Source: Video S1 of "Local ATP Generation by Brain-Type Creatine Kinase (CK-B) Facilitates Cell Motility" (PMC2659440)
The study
The authors ask whether brain-type creatine kinase (CK-B), an enzyme that regenerates ATP from phosphocreatine, has a role in the spreading and migration of cultured mouse astrocytes and fibroblasts.

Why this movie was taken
It compares primary astrocytes from embryonic wild-type (WT) and CK-B knockout (CKB-/-) mice in a barrier migration assay. Cells grow to confluence around a removable barrier, which is then lifted to expose a cell-free coated area. Four panels: WT on top, CKB-/- below; untreated at left, with 5 mM cyclocreatine (a creatine kinase inhibitor) at right. The movie opens with title cards naming each condition. The coating is laminin (10 µg/ml) according to the cards and caption. Time-lapse phase contrast, 10x objective, no fluorescent marker; one image every 10 min, 48 h according to the caption, played at 10 frames/s. "Time: 48 Hr" is printed on the last frame. No scale bar is visible in the frames supplied.

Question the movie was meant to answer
How do astrocytes move into the free area over time, and does this depend on CK-B or on creatine kinase activity?

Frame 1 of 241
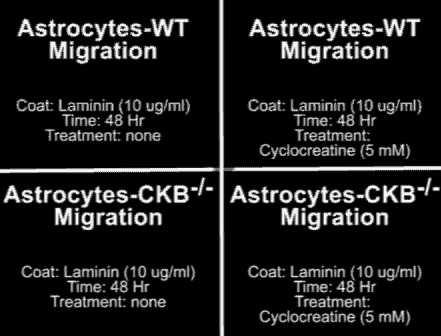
Astrocytes at the edge of a confluent sheet migrate when a neighbour-free surface opens beside them. From work on these and other crawling cells, Rac- and Arp2/3-driven actin polymerisation pushes a lamellipodium forward, integrins grip the laminin, and myosin II pulls the cell body after it. Each step uses ATP: actin subunits hydrolyse it as filaments turn over, and myosin spends it on contraction. CK-B transfers phosphate from phosphocreatine to ADP, so it could hold the ATP/ADP ratio high at a thin leading edge where demand is fast and local. Glycolysis and mitochondria also supply ATP, so losing CK-B may slow protrusion without abolishing it.

The experiment removes this buffer in two ways, by gene knockout and by 5 mM cyclocreatine, an analogue that creatine kinase phosphorylates. In human fibroblasts 2 mM cyclocreatine lowered creatine and phosphocreatine about tenfold while its own phosphorylated form accumulated (PMC6924099), so it probably displaces the normal buffer rather than blocking the enzyme outright. If it acts through CK-B, it should slow wild-type cells toward the knockout pace and add little in CKB-/- cells; a further slowing there would suggest another creatine kinase isoform or an off-target effect.

The cells' state cannot be judged yet, because this frame holds only the four title cards, which give genotype, treatment, laminin coating and 48 h duration. Starting density, edge shape and gap width remain unknown.

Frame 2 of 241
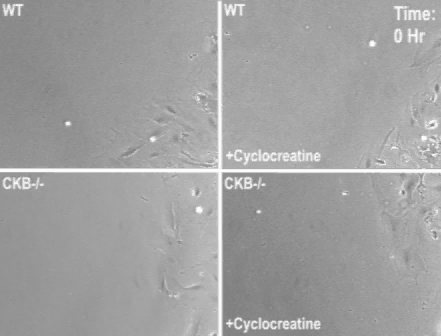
The astrocytes have just lost the barrier and now border open laminin, with their sheet confined to one side of each panel at the printed 0 Hr. This is the baseline, so no migration can be read yet. In untreated WT, several elongated cells already point thin processes into the free area. Many edge cells in the untreated CKB-/- panel lie along the border instead, probably because the barrier shaped them while they were confluent. The treated CKB-/- cells look broad and flat, and they occupy only the upper part of their border, so free surface lies below them as well as in front. Treated WT cells are mixed, with spindly cells beside a cluster of refractile material that may be stressed or dying cells.

These differences cannot yet be assigned to CK-B: the edges are uneven, the visible cells are few, and any cyclocreatine pre-exposure is not stated. Each front must be judged against its own starting line. Isolated bright, round bodies in the gap are probably loose dead cells or debris, not pioneers, since they show no spread lamella.

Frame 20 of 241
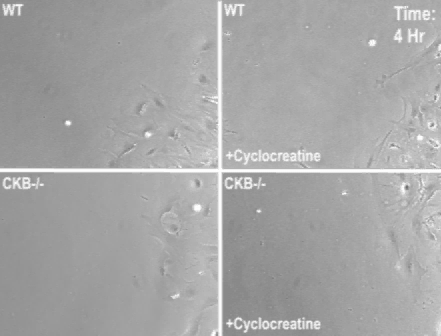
In the first 4 h the astrocytes mainly reshape and extend processes, and no panel yet shows its whole sheet advancing. Untreated WT cells loosen from their cluster and redirect processes, while their foremost tips stay near the starting line. The clearest protrusion is in cyclocreatine-treated WT, where one cell sends a long, thin process well into the gap. Another process enters from the opposite limit of that field, so its gap may be invaded from both sides. The inhibitor therefore does not abolish protrusion, perhaps because glycolysis and mitochondria still supply ATP.

In untreated CKB-/-, a loose, round cell appears over the gap at about 1 h and, almost certainly the same cell, lands at the border soon after. By about 3.5 h it has flattened into a disc with a thin rim. It is not a dividing edge cell, so it shows that adhesion and spreading remain possible without CK-B. In treated CKB-/-, two broad border cells taper and their bodies start to slide along the border, toward the cell-free surface below. Translocation has therefore begun there, though not across the gap.

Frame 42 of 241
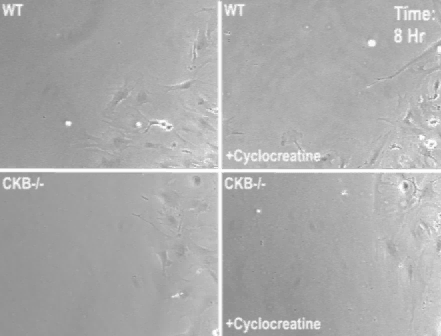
The untreated WT astrocytes have begun to turn protrusion into travel. A leading cell opens a broad, curved front by about 6 h, then narrows it, while its body moves outward and neighbouring processes reach farther onto the laminin. That sequence fits Rac-driven actin pushing followed by myosin-driven pulling of the body. Behind it, a cell rounds and turns refractile shortly before 8 h, then holds two dark bodies in line. This looks like cytokinesis, though chromosomes are not visible.

The untreated CKB-/- disc-shaped cell enlarges and builds a wide arc along one side of its rim, but by 8 h the arc is gone and thin processes remain, with little net gain. A second round cell, resting just behind the border since the start, flattens between about 5 and 7 h. Spreading without CK-B is therefore repeatable; whether protrusion is sustained less well cannot be judged from these cells.

In treated WT, the long process forks and lengthens until about 6 h, then its tip draws back, with no cell body following. A ruffled fan also enters the lower gap. The two treated CKB-/- border cells keep sliding along the border rather than across the gap. The WT lead is suggestive, but edge density differs between panels.

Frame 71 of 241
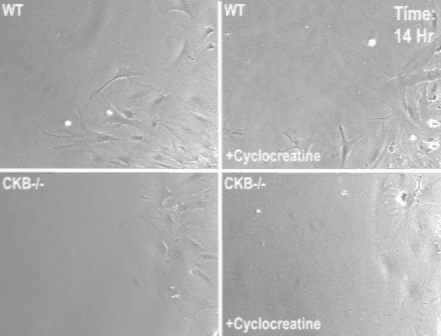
The untreated WT astrocytes now sustain their advance: the lower group carries cell bodies and branched processes well beyond their 8 h position, and the foremost upper cell becomes a long, polarised migrant. Protrusion, adhesion and rear retraction are probably cycling repeatedly. The cell that held two dark bodies at 8 h flattens by about 9 h into two cells lying end to end, which supports division. Others brighten and relax in turn without a clear pair. One loose bright body shifts outward among these cells, so it is probably being carried.

In treated WT, the long process withdraws as a broader cell extends behind it. A branched cell enters the lower part of the field and crawls into the gap, so cyclocreatine does not block translocation, though its starting point is unseen.

Untreated CKB-/- cells reshape and retract processes near their starting border. In treated CKB-/-, the upper margin holds its place, but the two sliding bodies travel on into the lower, previously empty surface, still parallel to the border; focus loss hides their finer shape. Loss of CK-B plus inhibitor therefore leaves cell-body translocation working. What is weak is movement outward from the sheet, in one field per condition.

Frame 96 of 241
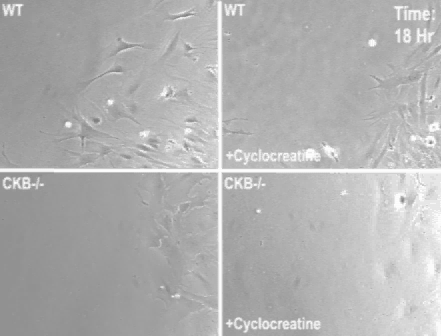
The untreated WT astrocytes now mostly fill in and reorient behind a front whose farthest tips gain little. The upper lead cell pulls in its long process, shortens and heads along the gap rather than across it, while a second cell leaves the lower group and polarises beside it. Behind them, a cell rounds up from about 14.5 h and stays refractile for roughly 3 h, then regains only a ragged edge by 18 h next to a dark neighbour. That is slow for ordinary mitosis, so delayed division, contraction or stress all remain possible. A curved lamella also enters at the far lower limit of the field from about 15 h, so cells may be approaching from beyond the visible gap.

In treated WT, edge cells push out spiky, branched fronts and gain modest ground. Farther into the gap, however, two spread cells lose their processes and turn compact and refractile within about an hour. Mitotic rounding, detachment or stress could explain this; respreading would argue against death.

Untreated CKB-/- cells keep forming curved edges and processes with little net gain, so protrusion seems poorly converted into travel. In treated CKB-/-, one border cell continues along the border into the lower surface. The rounded cell there stays refractile throughout, too long for ordinary mitosis.

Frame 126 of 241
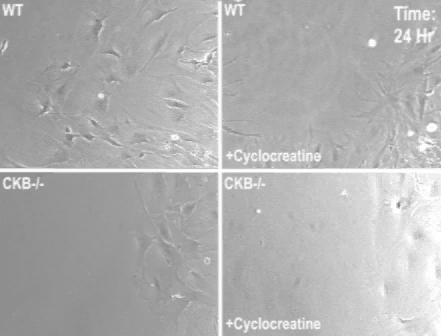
The untreated WT astrocytes have resumed their outward travel, so the earlier pause at the front was temporary. The second cell, which had left the lower group, stretches a long process across the gap, then brightens and rounds near 22.5 h. It gives way to two bodies in line that move apart by 24 h, leaving two separate flat cells. This is the strongest evidence for division so far, but chromosomes are not visible. The upper lead cell stays beside it, unrounded. Below, compact cell bodies now sit well beyond their 18 h positions, and another cell enters from the far limit at about 21 h. Migration, from this sheet and probably from beyond the field, does most of the filling, with division adding cells.

In treated WT, the two refractile cells flatten again, and an edge cell also rounds up and respreads. This argues against death and shows that shape recovery and adhesion persist under cyclocreatine. The main edge fans into fine radial processes but gains little ground.

Untreated CKB-/- cells broaden and bring some bodies slightly forward, a slow but real advance. In treated CKB-/-, a border cell crawls on along the border, so the lower surface is now occupied, while the upper margin stays still. Its long-rounded cell loses part of its halo and puts out short spikes, suggesting partial respreading.

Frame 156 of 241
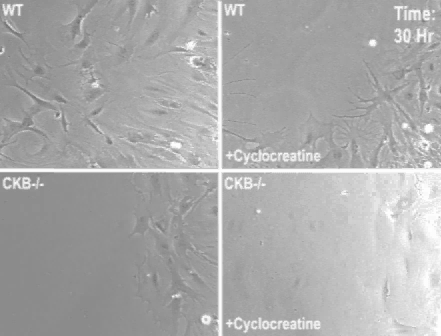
The untreated WT astrocytes now populate the gap right across their field, combining continued travel with probable division; a flat cell whose lamella entered earlier at the far lower limit now brings its body into view, so some arrivals do not come from the visible sheet. One front cell rounds up near 27 h and respreads within about an hour. Near 28 h another turns refractile with two bodies in line, then resolves into two slender cells that lie side by side and separate. This further likely division strengthens the earlier cases, though the newly occupied distance still points mainly to migration. With the leaders at the field's limit, further WT advance will be underestimated.

In treated WT, an edge cell thickens its radial spikes and a neighbour spreads a ribbed fan, but bodies advance only modestly. Actin-based protrusion is probably intact, with adhesion release or contraction perhaps limiting travel.

Untreated CKB-/- cells exchange shapes and processes while their front stays nearly in place. In treated CKB-/-, the long-rounded cell loses its compact form. The cell that had crawled along the border stops, narrows and, by about 30 h, pushes a faint wedge-shaped protrusion toward the gap, without its body following.

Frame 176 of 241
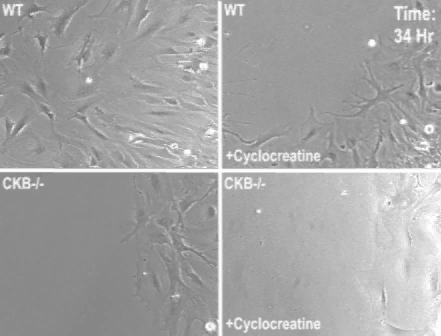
The untreated WT astrocytes now fill and rearrange the space they have colonised, probably with several divisions on top of continued crawling. A cell in mid-gap rounds up at about 32 h and respreads within an hour, ending as what look like two slender parallel bodies, which fits mitosis. Near the field's outer limit another turns compact and refractile, then lengthens as a bright streak partly out of view. The V of flat cells left there includes a neighbour already present before the rounding, so it is not a daughter pair. A third draws a long process into a rounded body by 34 h, which then becomes two-lobed; cytokinesis is possible. The small bright body beside the mid-gap cell never spreads and is probably debris.

In treated WT, the ribbed fan collapses and the spiky cell's branches persist, while bodies hardly advance; protrusions are remodelled without producing much travel. Lower in the gap, a process reaching in from the opposite limit of the field thickens and lengthens along existing cells.

Untreated CKB-/- cells branch more behind a front that gains only one short tip. In treated CKB-/-, the formerly rounded cell stays slender until about 34 h and then compacts again. The wedge-shaped protrusion of the border cell becomes clear, yet its body stays put.

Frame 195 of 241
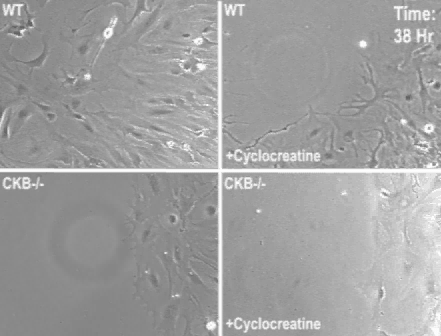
The untreated WT astrocytes keep crawling and reshaping inside territory they already hold. Near the outer limit a cell brightens and rounds by 36 h, then respreads within about an hour as branched, ragged cells. That speed suits mitosis, but I cannot trace two daughters with certainty. By 38 h another mid-gap cell has pulled into a refractile body between long, thin processes, which could be mitotic entry or contraction.

In treated WT, the process in the lower gap extends to the tip of an edge cell by about 37 h, then thins into a taut, beaded strand. It is probably anchored by that contact and under tension, linking cells from opposite sides of the field. The spiky cell remodels its branches around a body that barely moves.

Untreated CKB-/- cells withdraw the short tip gained earlier, so that protrusion was not consolidated into travel, while a cell behind the margin rounds and stays rounded. In treated CKB-/-, the recompacted cell remains refractile. The border cell keeps its wedge-shaped protrusion while its body holds its place, so the margin makes no clear advance.

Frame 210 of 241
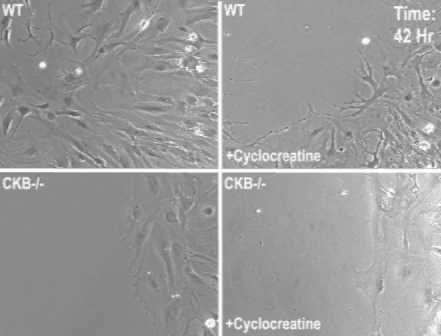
The untreated WT astrocytes keep cycling between contraction and spreading inside colonised territory. The mid-gap cell that was refractile at 38 h loses that look by about 40 h, so its rounding was reversible; no daughter pair is clear. Farther out, a crescent-shaped cell narrows to a thin process and gathers into a bright, round body by about 41 h, through mitotic entry, contraction or detachment. Toward the dense region, a long spindle cell rounds up around its middle just before 42 h, while its ends stay drawn out. Broad thin lamellae creep outward beside cells already there, so crowding has not stopped protrusion.

In treated WT, the strand stays anchored and thins further, while the spiky cell reworks its branches around a nearly fixed body.

In untreated CKB-/-, the rounded cell behind the margin flattens again, and an edge cell pushes ragged processes slightly outward. In treated CKB-/-, the border cell's protrusion, present since about 30 h, sharpens into a branched, curved-edged front with a trailing process along the border, but its body hardly follows. Protrusion therefore persists even with both perturbations; travel into the gap is what looks limited.

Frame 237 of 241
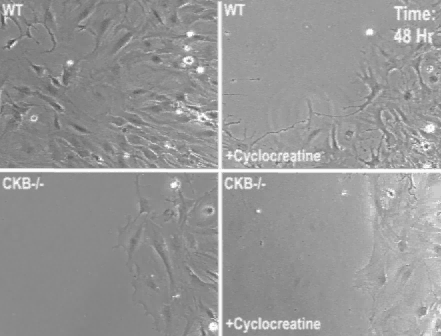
The untreated WT astrocytes end the assay filling territory they have already colonised. The spindle cell that rounded just before 42 h shows two touching bodies at 42 h, then two slender cells end to end within an hour, the clearest likely division of this interval. The bright, round body farther out flattens by about 44 h, arguing against detachment. Nearby, two touching round bodies also suggest cytokinesis, but one small refractile body persists, so death or debris remains possible. Another cell draws a long process into a refractile body and respreads by 46 h, while one below it stays round for about 2 h before flattening, as mitosis or contraction might produce.

In untreated CKB-/-, an edge cell arches, contracts and is still round at 48 h; its neighbour pushes a ragged tip slightly outward. Contraction therefore works without CK-B. The strand and spiky cell in treated WT stay anchored, and the branched protrusion in treated CKB-/- broadens without carrying its body into the gap.

Overall, either perturbation leaves protrusion and rounding intact but limits travel into the gap, consistent with CK-B supplying local ATP. ATP was not measured, however, and uneven starting edges and single fields prevent firm ranking or exclusion of off-target effects.

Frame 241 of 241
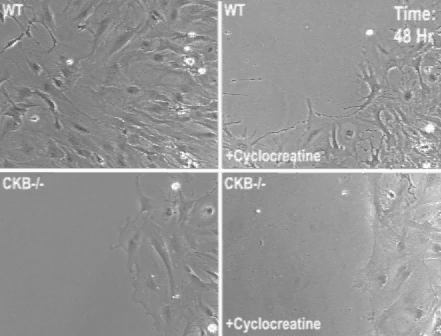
The untreated WT astrocytes finish by remodelling within occupied territory rather than gaining ground. One cell near the outer limit lengthens a process, a mid-gap cell bends its body, and several refractile cells in the dense region behind flatten, while others brighten nearby. Contraction and respreading therefore continue there, within less than an hour. The cells seem to change in a jump, but the same uneven stepping recurs throughout the movie, so it is not a sudden event in the cells.

In treated WT, the anchored strand and spiky cell hold their shape. The untreated CKB-/- edge gains almost nothing, and the bright body near it stays round. In treated CKB-/-, the branched protrusion becomes fainter while cells behind it rearrange, again without the margin advancing.

These cells can still change shape, then, but translocation into the gap looks limited. Short local ATP supply is one plausible cause, though weaker adhesion turnover or contraction would look the same here.

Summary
Astrocytes enter free laminin by pushing out actin-based protrusions, gripping with integrins and pulling the body forward with myosin. Each step uses ATP, and CK-B could replenish it locally. From 0 to 4 h, cells in all conditions mainly reshaped. By 8 h, untreated WT cells were moving bodies outward; their farthest tips paused near 18 h, then cells spread across the visible gap by about 30 h, some arriving from the field's far limit. Textured, cell-covered area rose from about a quarter to nearly all of the WT field. Many cells then rounded and respread, some probably dividing, until 48 h.

Untreated CKB-/- cells let loose round cells settle and spread, and made arcs, processes and ragged edges, but retracted many and advanced only slightly (about a third to two fifths covered). Cyclocreatine-treated WT cells kept extending, to just over half the field; much of this lay in the lower gap or came from its far limit, while bodies at the main edge became nearly stationary beneath branched protrusions. Treated CKB-/- cells hardly crossed their upper margin, but two crawled along the border for about 20-26 h into initially empty surface, and one held a protrusion into the gap from about 30 h. Shape change and some translocation thus survived both perturbations, while sustained travel into the gap was weaker. Local ATP shortage is a plausible explanation, not a measured one.

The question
Partly. Untreated WT astrocytes move as loosely connected, polarised cells that repeatedly protrude and translocate, whereas the other three populations gain less ground, treated WT falling between WT and the knockouts. Frame 42 shows WT's early lead, frames 126 and 156 its wide advance, and frame 241 the final difference. This supports a role for CK-B, and the inhibitor result agrees. Cyclocreatine caused no visible extra slowing in knockout cells, but they move so little outward that one could be hidden. In the authors' companion fibroblast movie, treated cells became thin and branched most strongly when they expressed CK-B, which favours an action through this enzyme. Single fields, uneven starting edges, focus loss, and WT cells entering and leaving the field prevent reliable front speeds. Division may also contribute to WT filling; in breast tumour cells cyclocreatine raised the G1 fraction at 24 and 48 h (PMC8749968), so the treated gap could lack cells as well as motility.

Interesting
First, treated WT cells form spiky, branched fronts around fixed bodies (24–48 h), unlike the broader CKB-/- margins with or without drug. A purely off-target effect should also appear in treated knockouts, so CK-B may be needed for this shape, perhaps by trapping phosphorylated cyclocreatine. I am confident of the shape, not the cause. Compare knockout and CK-B-rescued cells across doses, imaging F-actin, active RhoA and ATP.

Second, untreated WT cells round up and yield apparent pairs at about 8, 22–24, 28, 32 and 42 h. Migration into free space may accompany cell-cycle entry. Division is likely in several of these, but a difference between genotypes is unproven. Track H2B-labelled nuclei, measure EdU uptake, and repeat with proliferation blocked.

Third, one treated WT process, reaching in from the far limit of the field, contacts an edge cell by about 37 h and persists as a thin, beaded strand to 48 h. It may carry tension and anchor both cells through failed adhesion release. Persistence is clear; tension is a guess. Cut it with a laser to measure recoil, and image N-cadherin and paxillin.

